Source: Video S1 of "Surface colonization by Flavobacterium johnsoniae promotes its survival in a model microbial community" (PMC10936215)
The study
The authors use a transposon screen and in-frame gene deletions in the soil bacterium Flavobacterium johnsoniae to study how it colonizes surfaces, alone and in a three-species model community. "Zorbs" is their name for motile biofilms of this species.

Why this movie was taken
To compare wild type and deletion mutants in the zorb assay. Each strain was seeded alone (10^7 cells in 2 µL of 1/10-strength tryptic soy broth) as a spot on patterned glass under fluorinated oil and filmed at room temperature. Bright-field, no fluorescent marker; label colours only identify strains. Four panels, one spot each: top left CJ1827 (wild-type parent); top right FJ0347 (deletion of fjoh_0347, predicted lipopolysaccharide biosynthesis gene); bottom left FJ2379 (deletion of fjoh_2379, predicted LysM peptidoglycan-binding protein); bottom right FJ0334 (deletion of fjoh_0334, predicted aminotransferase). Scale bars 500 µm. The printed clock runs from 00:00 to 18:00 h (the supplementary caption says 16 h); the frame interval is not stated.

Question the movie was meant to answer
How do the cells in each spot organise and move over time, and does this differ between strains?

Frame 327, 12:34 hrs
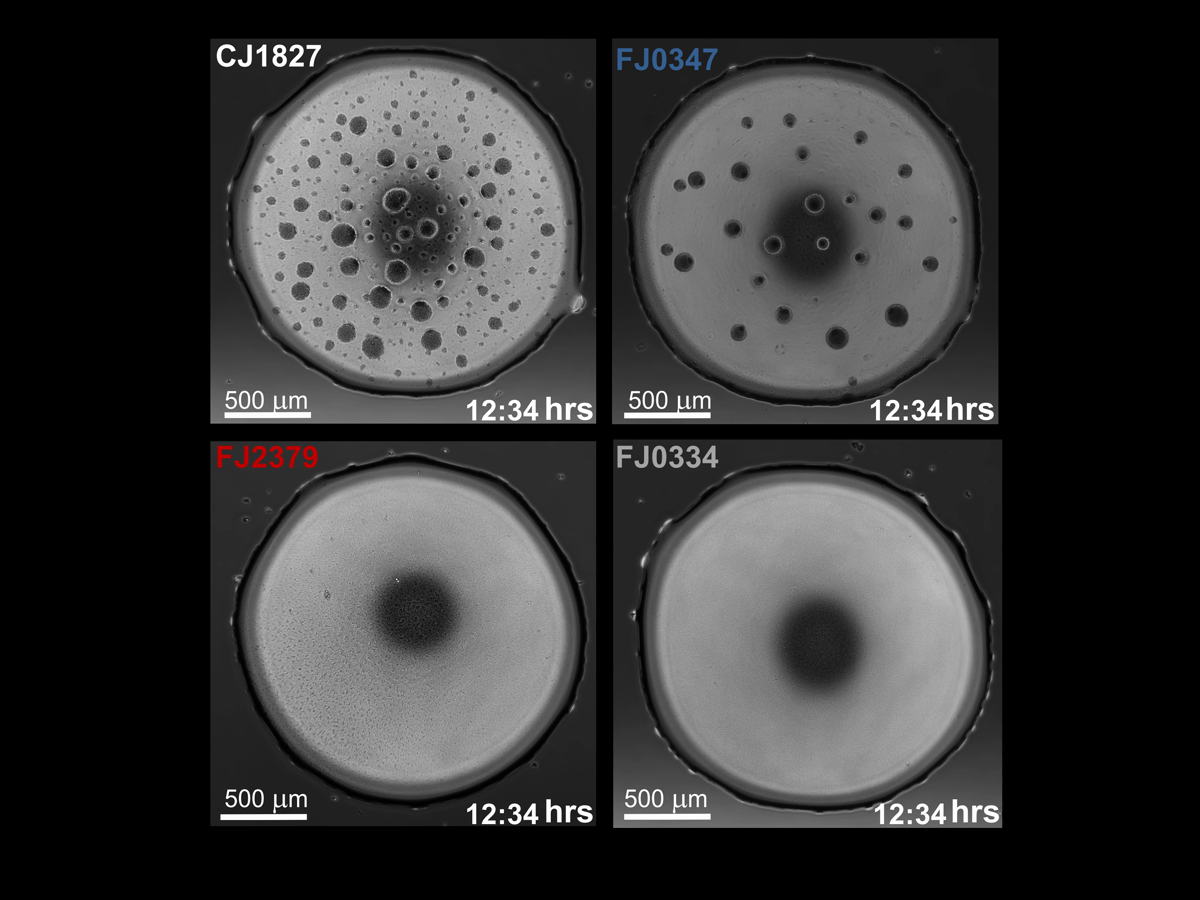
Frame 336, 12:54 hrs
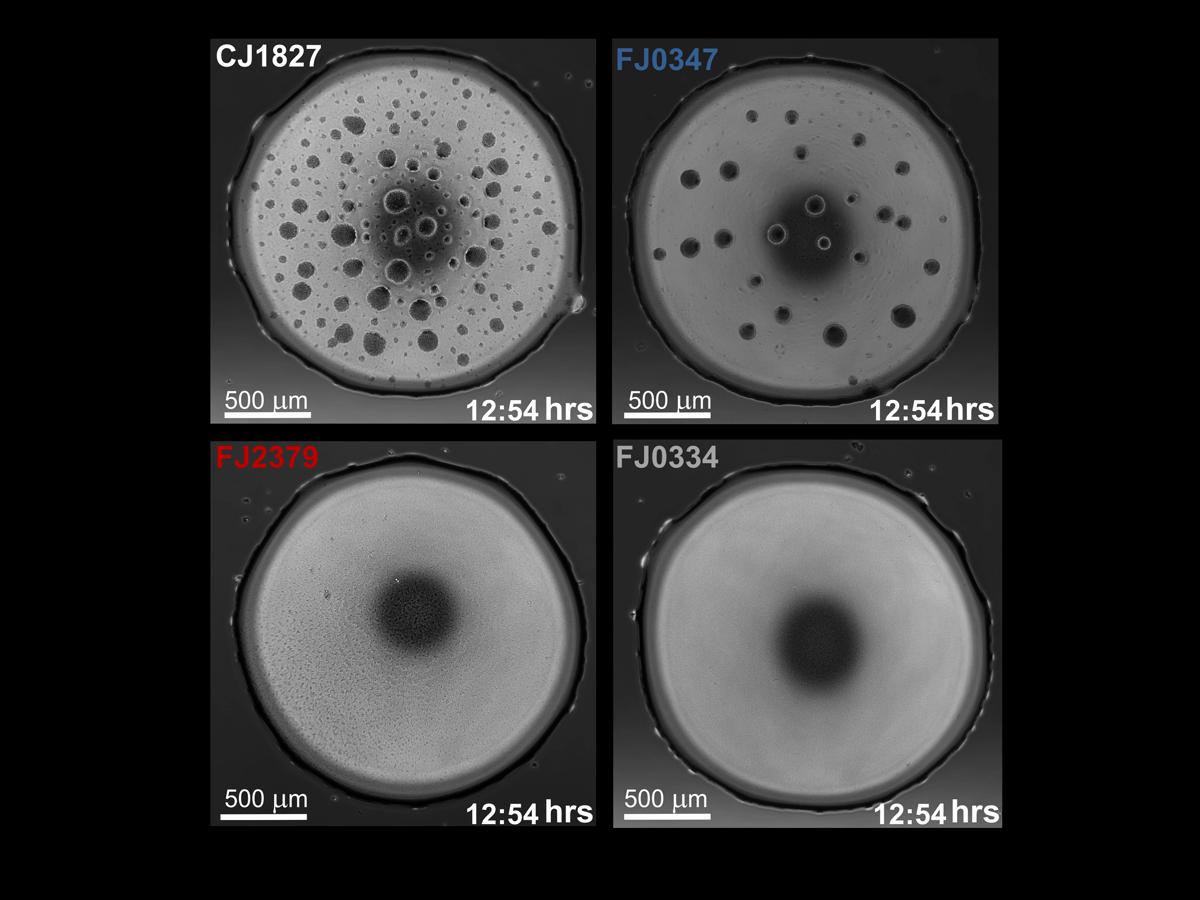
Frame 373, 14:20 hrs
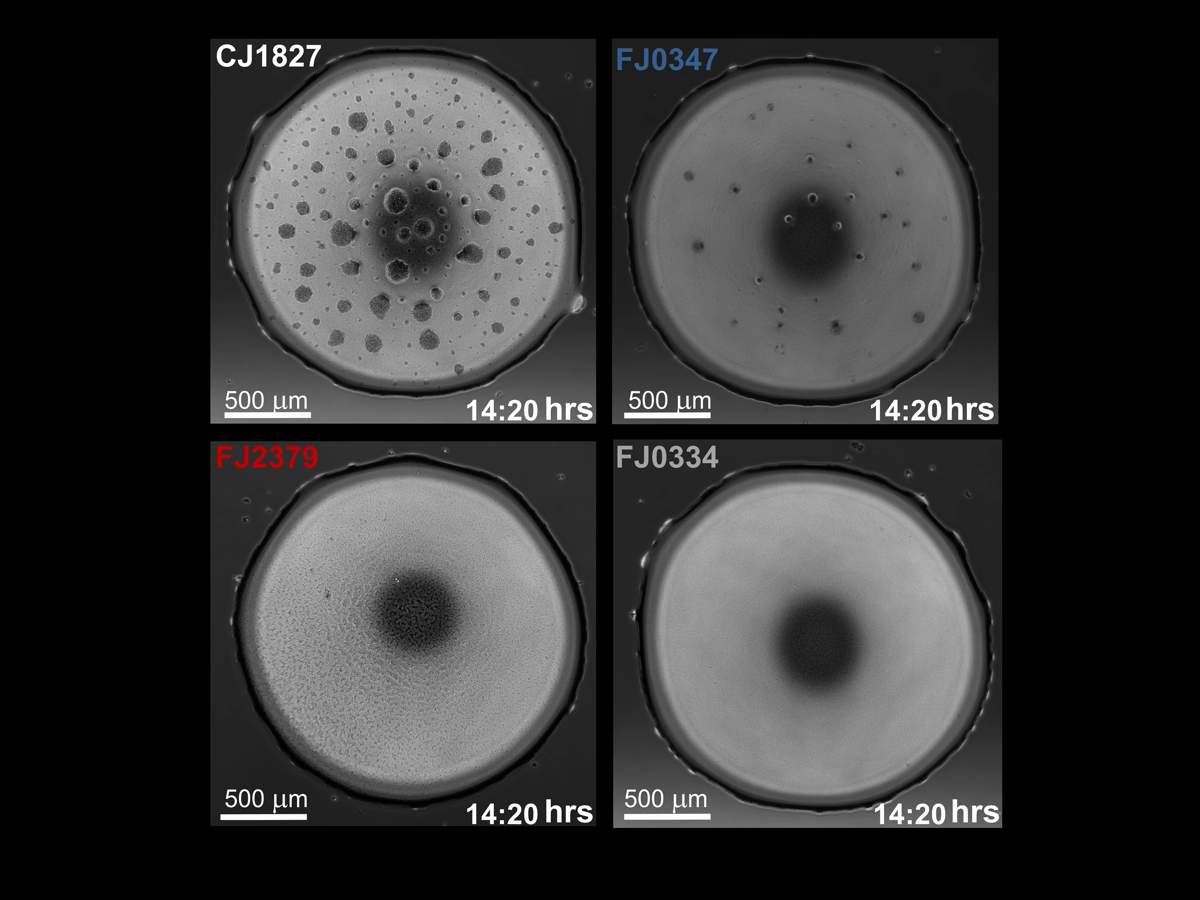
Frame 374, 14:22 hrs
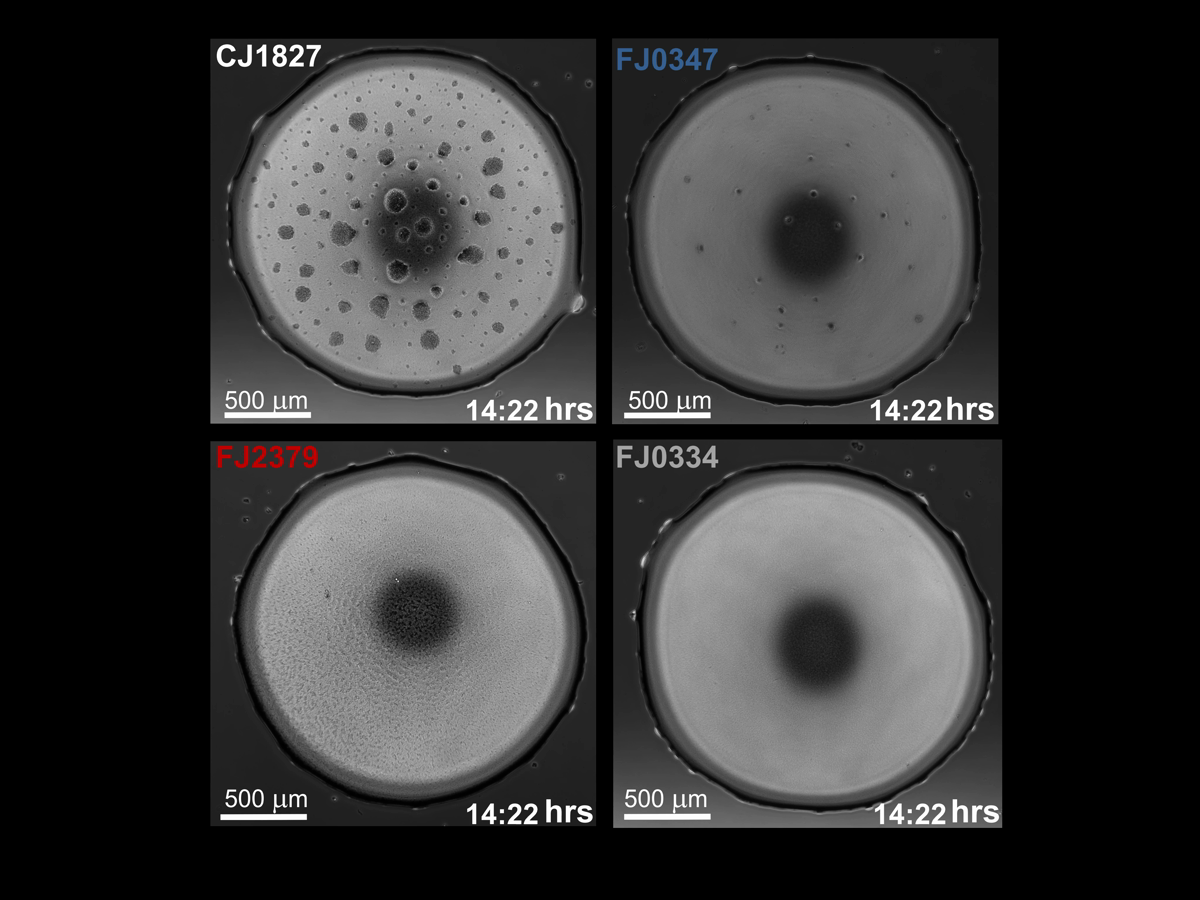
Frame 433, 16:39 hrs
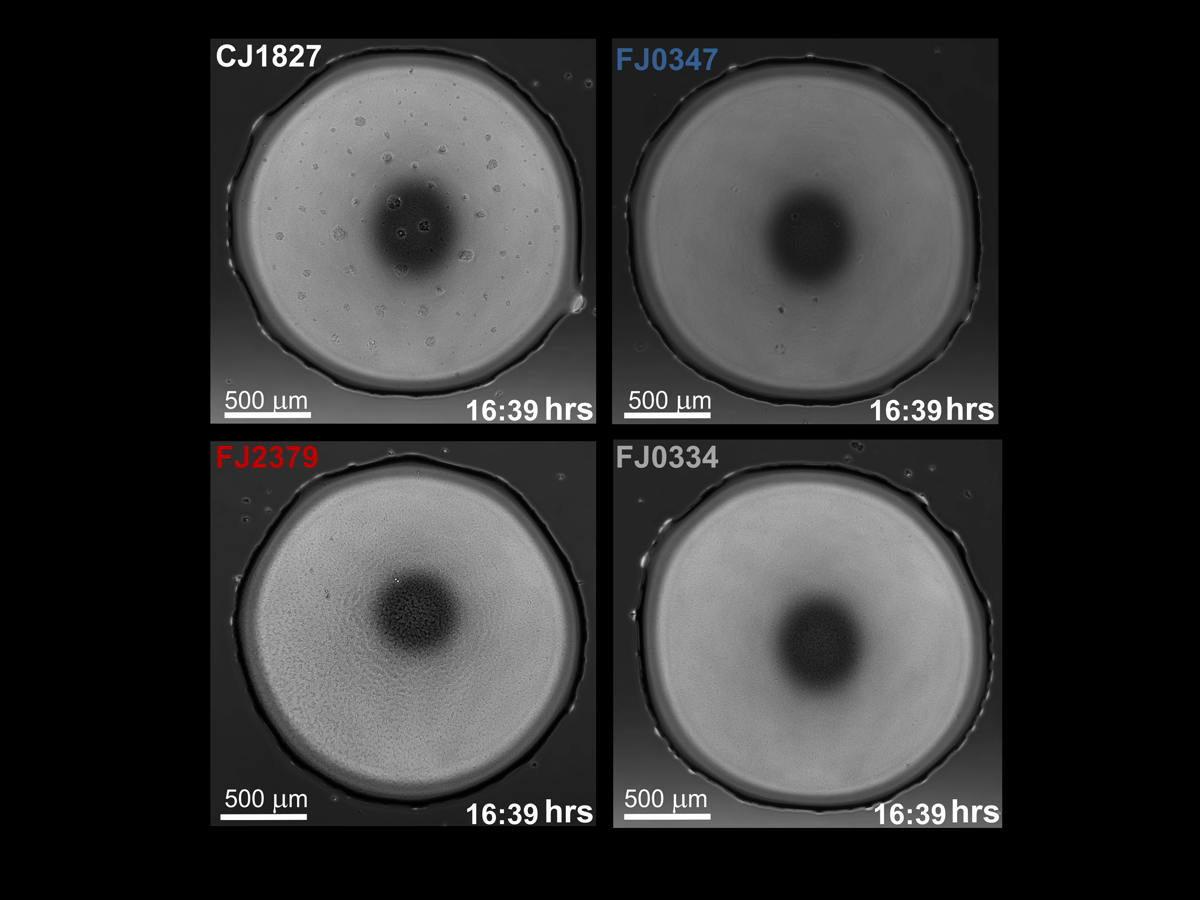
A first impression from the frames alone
Two separate populations dismantle their zorbs from nearly the same time, at very different rates. Frames: in two isolated drops, zorbs begin shrinking at about 13:40. FJ0347 is nearly clear within an hour. Wild type takes more than two hours, and its zorbs stay in place. Zorb size, shape and motility differ between the strains, yet onset is shared, so onset and rate look separable. Onset follows the end of darkening in the two non-zorb drops (about 13:00-13:30). Inference: running out of a nutrient or oxygen triggers active release, and envelope composition sets how fast cells let go. Phage or enzymatic lysis, or a temperature or handling event common to the slide, could also synchronise drops. The background describes zorb formation, not a programmed end.

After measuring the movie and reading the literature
Mutant bacterial clusters dissolve faster, starting together
In one drop each of normal and mutant soil bacteria, crawling clusters start breaking up within about ten minutes of each other near 13.5 hours, but the mutant's clusters, which lack a predicted surface-sugar gene, dissolve about three times faster, and the lost darkness reappears around them; the cause was not tested.

What cannot be settled comes first: there is one drop per strain, no second movie, and no test of cause. Replicates, complementation, staggered starts and viability stains would all be needed.

Flavobacterium zorbs are clusters of gliding cells that crawl, fuse and finally come apart. The first reader saw the wild-type drop and the FJ0347 drop (predicted LPS gene deleted) start coming apart together and finish at very different times. The pixels confirm this for these two drops.

The movie has one true image per ten minutes or so. Fitted onsets are 13.47 h in wild type and 13.63 h in FJ0347; the median zorb has lost 15% at 13.78 h in both (68 and 13 zorbs). A stricter 5% loss comes about 11 minutes earlier in wild type at all three thresholds, and a sector analysis gave the opposite order, so the start is shared only to about one image. The pace clearly differs: median 1.26 h against 0.40 h per zorb. Eleven of 13 FJ0347 zorbs beat the wild-type median at the main threshold, and 13 of 13 and 12 of 12 at the other two. None beats the fastest wild-type zorb, but matching for area or content leaves the gap.

As zorbs vanish their surroundings darken. The total holds in wild type (0.139 to 0.133) and rises in FJ0347 (0.092 to 0.114), then stays. That suits release of cells and argues against lysis, without a stain to prove it. Rim position and outside brightness show no step.

Darkening slows at 12.5-12.75 h in the two drops lacking large zorbs and wild-type zorbs stop gaining at 12.46 h, about an hour before release. A nutrient or oxygen limit is the best guess, and Pseudomonas aggregates behave so. Yet growth landmarks spread from 12.5 to 14.4 h across the four drops, and age and clock are not separated from depletion.

The paper plots the wild-type decline as a mean of three movies (Fig 5B), but for FJ0347 gives only biofilm, hydrophobicity, merging and speed (Fig S6). The earlier zorb paper reports dispersal at about 15 h and a related LPS mutant; its Fig 2d,e, which I could not view, plots size and number over time, so a comparable curve may exist. Dispersal at the end of growth is ordinary. What remains is that a strain with heavier biofilm loses its zorbs faster, in one drop.

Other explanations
1. Cell-age or density (quorum) timer instead of depletion: about 0.2. Predicts the same; not separable here.
2. Slide-wide physical event: about 0.12. For: simultaneity; FJ2379's fine texture peaks at about 14.2-14.4 h and then fades slowly. Against: no step in rim position or outside brightness; growth slows an hour earlier; 3 WT movies average to a peak near 13.4 h with small error, though whether they shared a slide or day is not stated; the earlier paper gives about 15 h. Silent temperature change not excluded.
3. Lysis or phage as the main route: about 0.06. Against: opacity of the surroundings rises and remains over 3 h. Untested by stain; partial lysis possible.
4. Drop-to-drop variation produces the rate gap: about 0.25. One FJ0347 drop; cannot be tested.
5. Geometry rather than envelope: zorbs of FJ0347 are rounder and denser per pixel (0.66 against 0.43). Matching area and content leaves the gap, so amount alone is rejected; thickness, shape and matrix are not.
6. Motility loss as direct cause: low. FJ0347 zorbs still move at about 1.0 um/min while shrinking (few tracks); added CCCP froze zorbs rather than dispersing them.
Rivals 4 and 5 concern the rate and 1-3 the trigger, so the figures do not sum to one.

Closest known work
NEAREST, PMC8481357 (opened): same species and under-oil device. WT zorbs disperse into single cells at about 15 h, slowing as they shrink. A mutant in another predicted LPS gene, fjoh_0352, makes larger, hyper-motile zorbs. By its caption, Fig 2d,e plots zorb diameter, number and speed against time, and tracks run to 21 h; I could not view that figure, so an LPS mutant's dispersal curve may already be in print, though the passages read do not discuss its rate. Left as new: the rate gap for FJ0347, the near-shared onset and the material balance.
PMC2677461 (opened): Pseudomonas aggregates disperse on starvation or oxygen limitation with OD rising without growth. Same principle; other species, no LPS comparison.
Search openings only, not read: PMC7768729 (Vibrio cholerae dispersal screen), PMC8406328 (O-antigen and aggregate type), PMC10617509 (respiratory inhibition disperses Pseudomonas).

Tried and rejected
Checks (missing module) and 5 (no output) gave nothing. Sector onsets gave the reverse order and were set aside for per-zorb times, as FJ0347 zorbs cross sector borders. Threshold dependence tested at 0.80, 0.85, 0.90: medians hold. Size and content as explanations tested by matching: rejected. Drift and brightness steps: not found. Lysis as main route: disfavoured by kept opacity. An oxygen-like edge-to-centre wave: half-times correlate weakly with position (rho -0.29 in 68 WT zorbs, -0.76 in 13 FJ0347 zorbs; outer zorbs marginally earlier), differences near or below the 10 min interval, so neither shown nor excluded. FJ0347 retreat first had n=4, redone with looser linking, n=9. Literature searches found no match for an LPS mutant with altered zorb dispersal rate.

